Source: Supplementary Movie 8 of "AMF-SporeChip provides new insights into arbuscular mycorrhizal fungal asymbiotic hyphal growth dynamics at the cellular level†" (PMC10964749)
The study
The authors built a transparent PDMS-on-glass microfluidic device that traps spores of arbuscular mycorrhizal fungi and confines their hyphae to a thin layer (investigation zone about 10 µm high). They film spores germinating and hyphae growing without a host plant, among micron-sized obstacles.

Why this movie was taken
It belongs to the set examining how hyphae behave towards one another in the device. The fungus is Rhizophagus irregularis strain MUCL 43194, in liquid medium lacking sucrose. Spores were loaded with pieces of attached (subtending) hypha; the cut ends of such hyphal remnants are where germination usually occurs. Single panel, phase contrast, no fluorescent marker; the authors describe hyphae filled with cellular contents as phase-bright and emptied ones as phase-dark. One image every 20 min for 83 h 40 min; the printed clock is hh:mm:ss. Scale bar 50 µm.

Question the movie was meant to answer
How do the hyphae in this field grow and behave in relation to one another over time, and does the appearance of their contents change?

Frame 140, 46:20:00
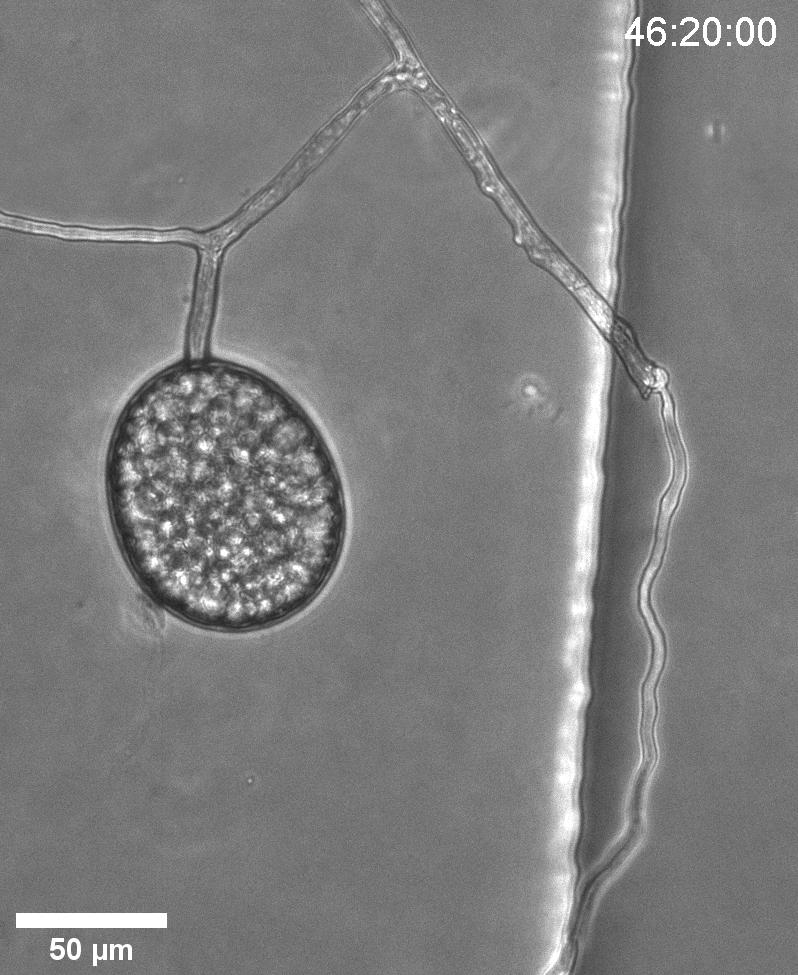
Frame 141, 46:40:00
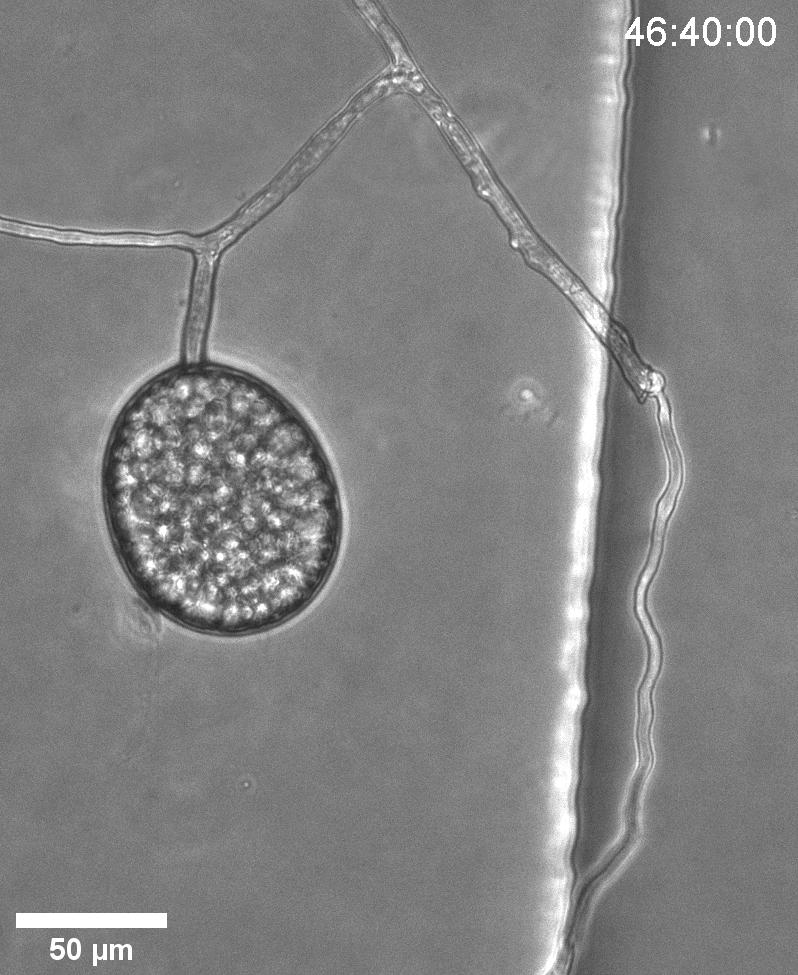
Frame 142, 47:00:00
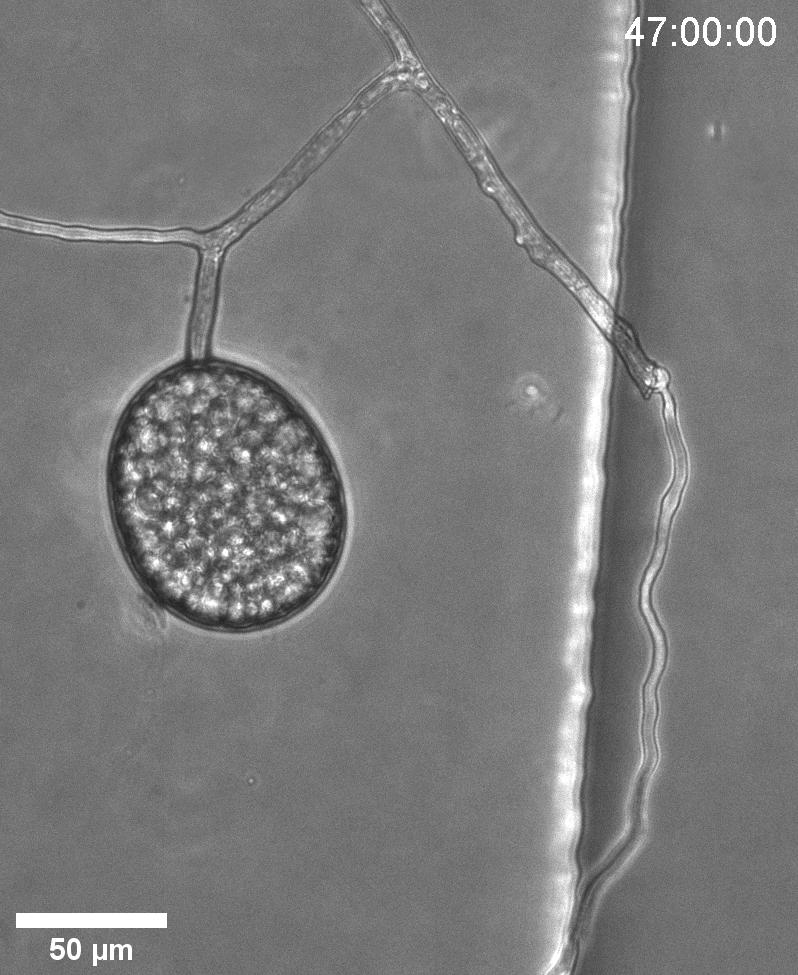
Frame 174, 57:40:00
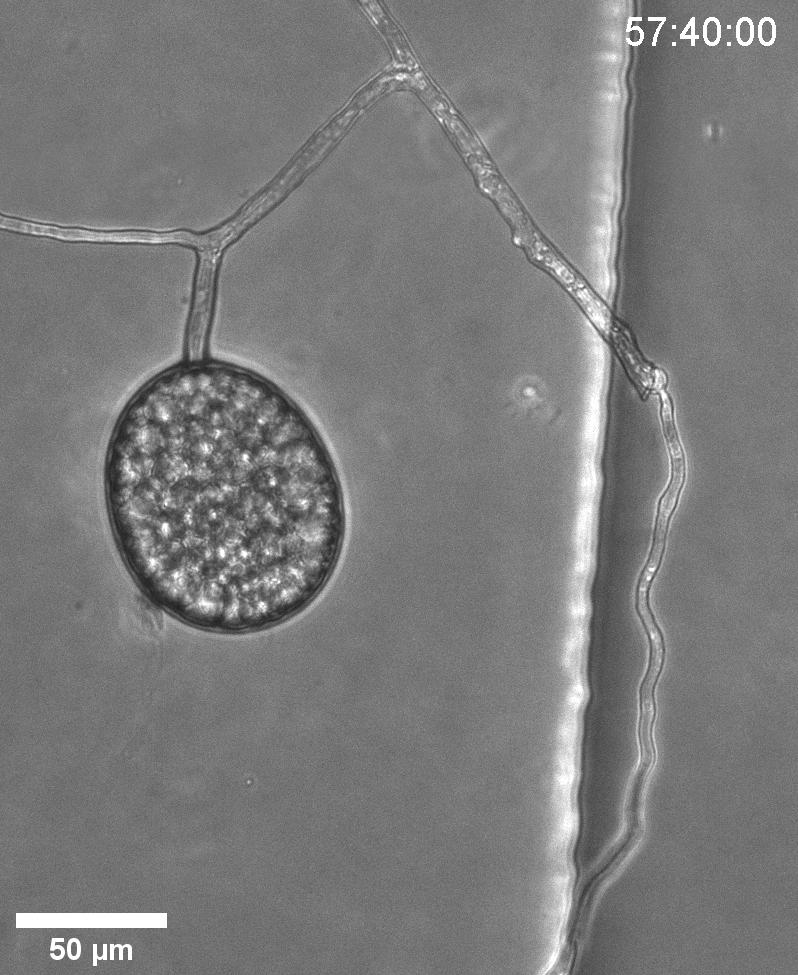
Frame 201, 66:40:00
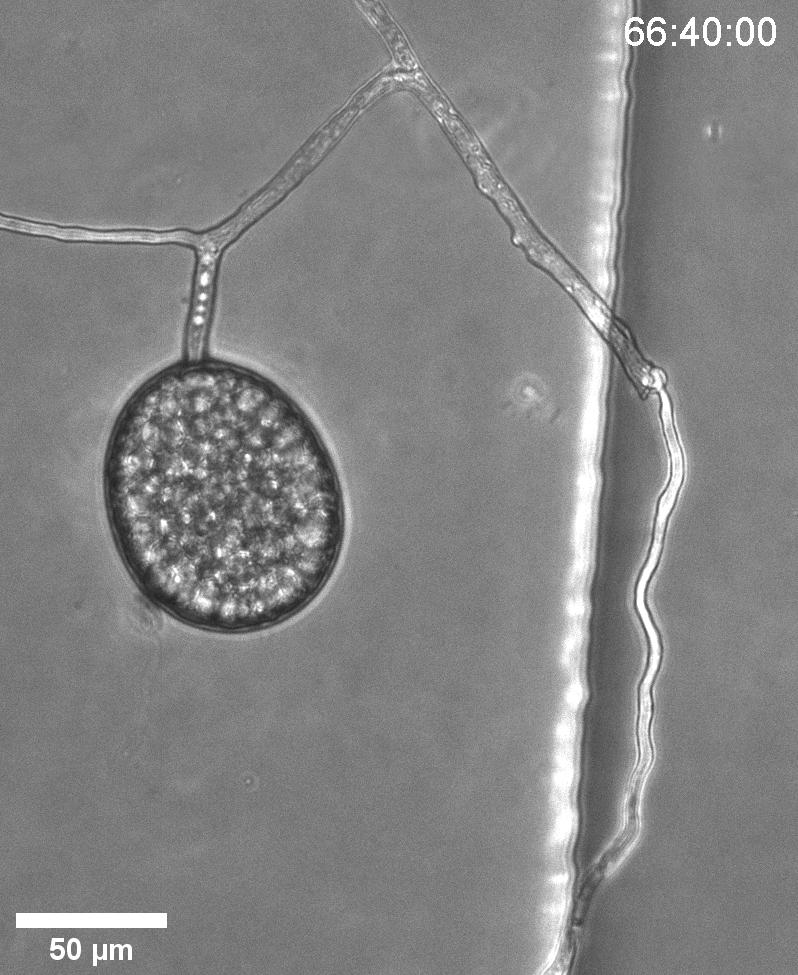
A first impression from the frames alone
The old network appears to take over the runner: it empties toward its origin, then refills from the opposite end. Seen: the runner is smooth and phase-bright until 57:00. It turns dull and beaded near the stump at 57:20 and farther away by 58:20. After about 3 h with stranded bodies in place, a phase-bright front leaves the bud at 61:20 and advances at about 30 µm/h, nearing the wall at 66:40. Known: AM hyphae of one strain can fuse, and AM fungi are reported to reoccupy abandoned hyphae. Inference: a hypha built from one end was abandoned by that end and reused by the partner it had joined, reversing its supply polarity. Contact came about 44 h before the collapse, so the join may have been sealed, or flow may have been balanced until the runner's own pressure or supply failed. The background mentions filled and emptied hyphae but no such change of supplier.

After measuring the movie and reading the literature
Emptied fungal thread refills from its opposite end
In one of one such event, a fungal thread lost its bright contents in steps two days after touching an older hypha's stump, and was then refilled by a bright front advancing from the stump at about 30 µm per hour.

This is one event (1 of 1 runner), unlabelled, with the runner's origin out of view. The sequence is real; who supplied what is inferred.

The runner's tip reaches the swollen bud on the cut stump at about 14 h, and one frame later the bud's smooth cap turns vesicular. For 43 h the runner looks unchanged. Then, within one 20 min interval (57:00-57:20), the first 103 µm from the bud dulls while the rest stays constant. A boundary appears near 145 µm, that compartment dulls fully by 59:40, and a last boundary near 185 µm appears by about 60:20. The emptying is stepped, which the first reader missed. Spore, wall and neighbouring hyphae show no matching change.

At about 61 h a sharp bright front leaves the bud and advances at 29.5 µm/h (R2 0.998), without stalling at the first boundary. The refilled lumen is brighter than the original. Later, droplets leave the spore and the far runner becomes turbulent, which fits connection by then but not the source of the first refill.

The best reading is septated retraction toward the unseen origin, then reoccupation from the stump. Some measurements do not help it: the next compartment did not brighten as contents supposedly passed, and the stump's slight dimming began before the refill. Residue stayed in place, so lysis remains possible. A new hypha inside the old wall is not excluded by an unchanged width. The stump did not brighten at the dulling, so drainage into it is unsupported. Whether the join was open during the quiet 43 h cannot be told.

The paper already reports half of this. The Movie 8 legend, text and Fig. 5d describe bright contents pushed from the spore side into the attached hypha, then branching. The 80 h panel even shows the partly refilled runner, but the emptying is not described in what I read. The paper's reversible-retraction kymographs refill from the side of withdrawal, at 0.2 ± 0.1 µm/min against 0.49 here. A review describes repopulation of abandoned hyphae and only hypothesises one protoplasm displacing another after fusion.

Of five other movies only Movie 9 could test it: over about 14 h after fusion its runner never lost more than 2.8% in an interval, against 12% here, but that is shorter than the 43 h delay. Two of two side branches arise near former boundaries, a post hoc hint. What is left as new is the emptying before the takeover: a modest addition that labelled partners and a wider view would decide.

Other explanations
1. Death or lysis in place after contact or fusion, then reuse of the tube, about 22%. For: near-simultaneous loss over 103 µm, vesicular residue, stranded bodies, no brightening next door. Against: ordered boundaries moving away from the bud.
2. A new hypha growing inside the old wall from the stump, about 15%. For: constant rate, sharp front, no stall at the first band; R. irregularis regrows through septa after injury. Against: no second wall, width unchanged, but a thin inner wall would be below resolution.
3. Fusion delayed until about 61 h: compatible with all of these. The bud change at frame 44 suggests but does not prove earlier fusion.
4. Runner drained into the stump: not supported; the stump did not brighten, though brightness is a weak gauge.
5. Refill from the unseen origin: rejected.
6. Focus, illumination or splice artefact: rejected, about 2%.

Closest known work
Nearest: PMC10964749 (opened, source): same movie, same refill and direction; reversible retraction in other hyphae. Left as new: the stepped emptying of this runner before the refill, and that it emptied from, and refilled from, the bud end.
PMC12712441 (opened, passages): AMF isolate emptied hyphae with septa and can repopulate abandoned hyphae by septum removal (citing Lee 2011, not opened); lists post-fusion incompatibility (retraction plus septa) and, as hypothetical, one protoplasm displacing another after fusion. Differs: no time-lapse of both in one fused hypha in the passages read.
PMC7989550 (opened, passages): healing after cutting; R. irregularis regrows through septa and restores flow. Differs: injury-based.
PMC11882455 (opened, keyword passages): network growth and flow; no emptied-then-refilled hypha seen there.
PMC9938072 (abstract only): anastomosis frequencies.

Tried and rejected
Focus or illumination change (flat controls). Refill from the unseen origin. Neighbour-compartment and stump brightening as signs of where contents went: both negative. Inner wall by width: no change, resolution insufficient. A half-maximum front finder jumped to 187 µm at frame 198 and was replaced by a local tracker. Motion indices before frame 200 were noise-dominated, so they cannot say whether the join carried flow. A first Movie 9 trace missed the hypha and was discarded; the corrected trace, checked on the image, is used. The 2% branch figure ignores that branches may prefer bends.

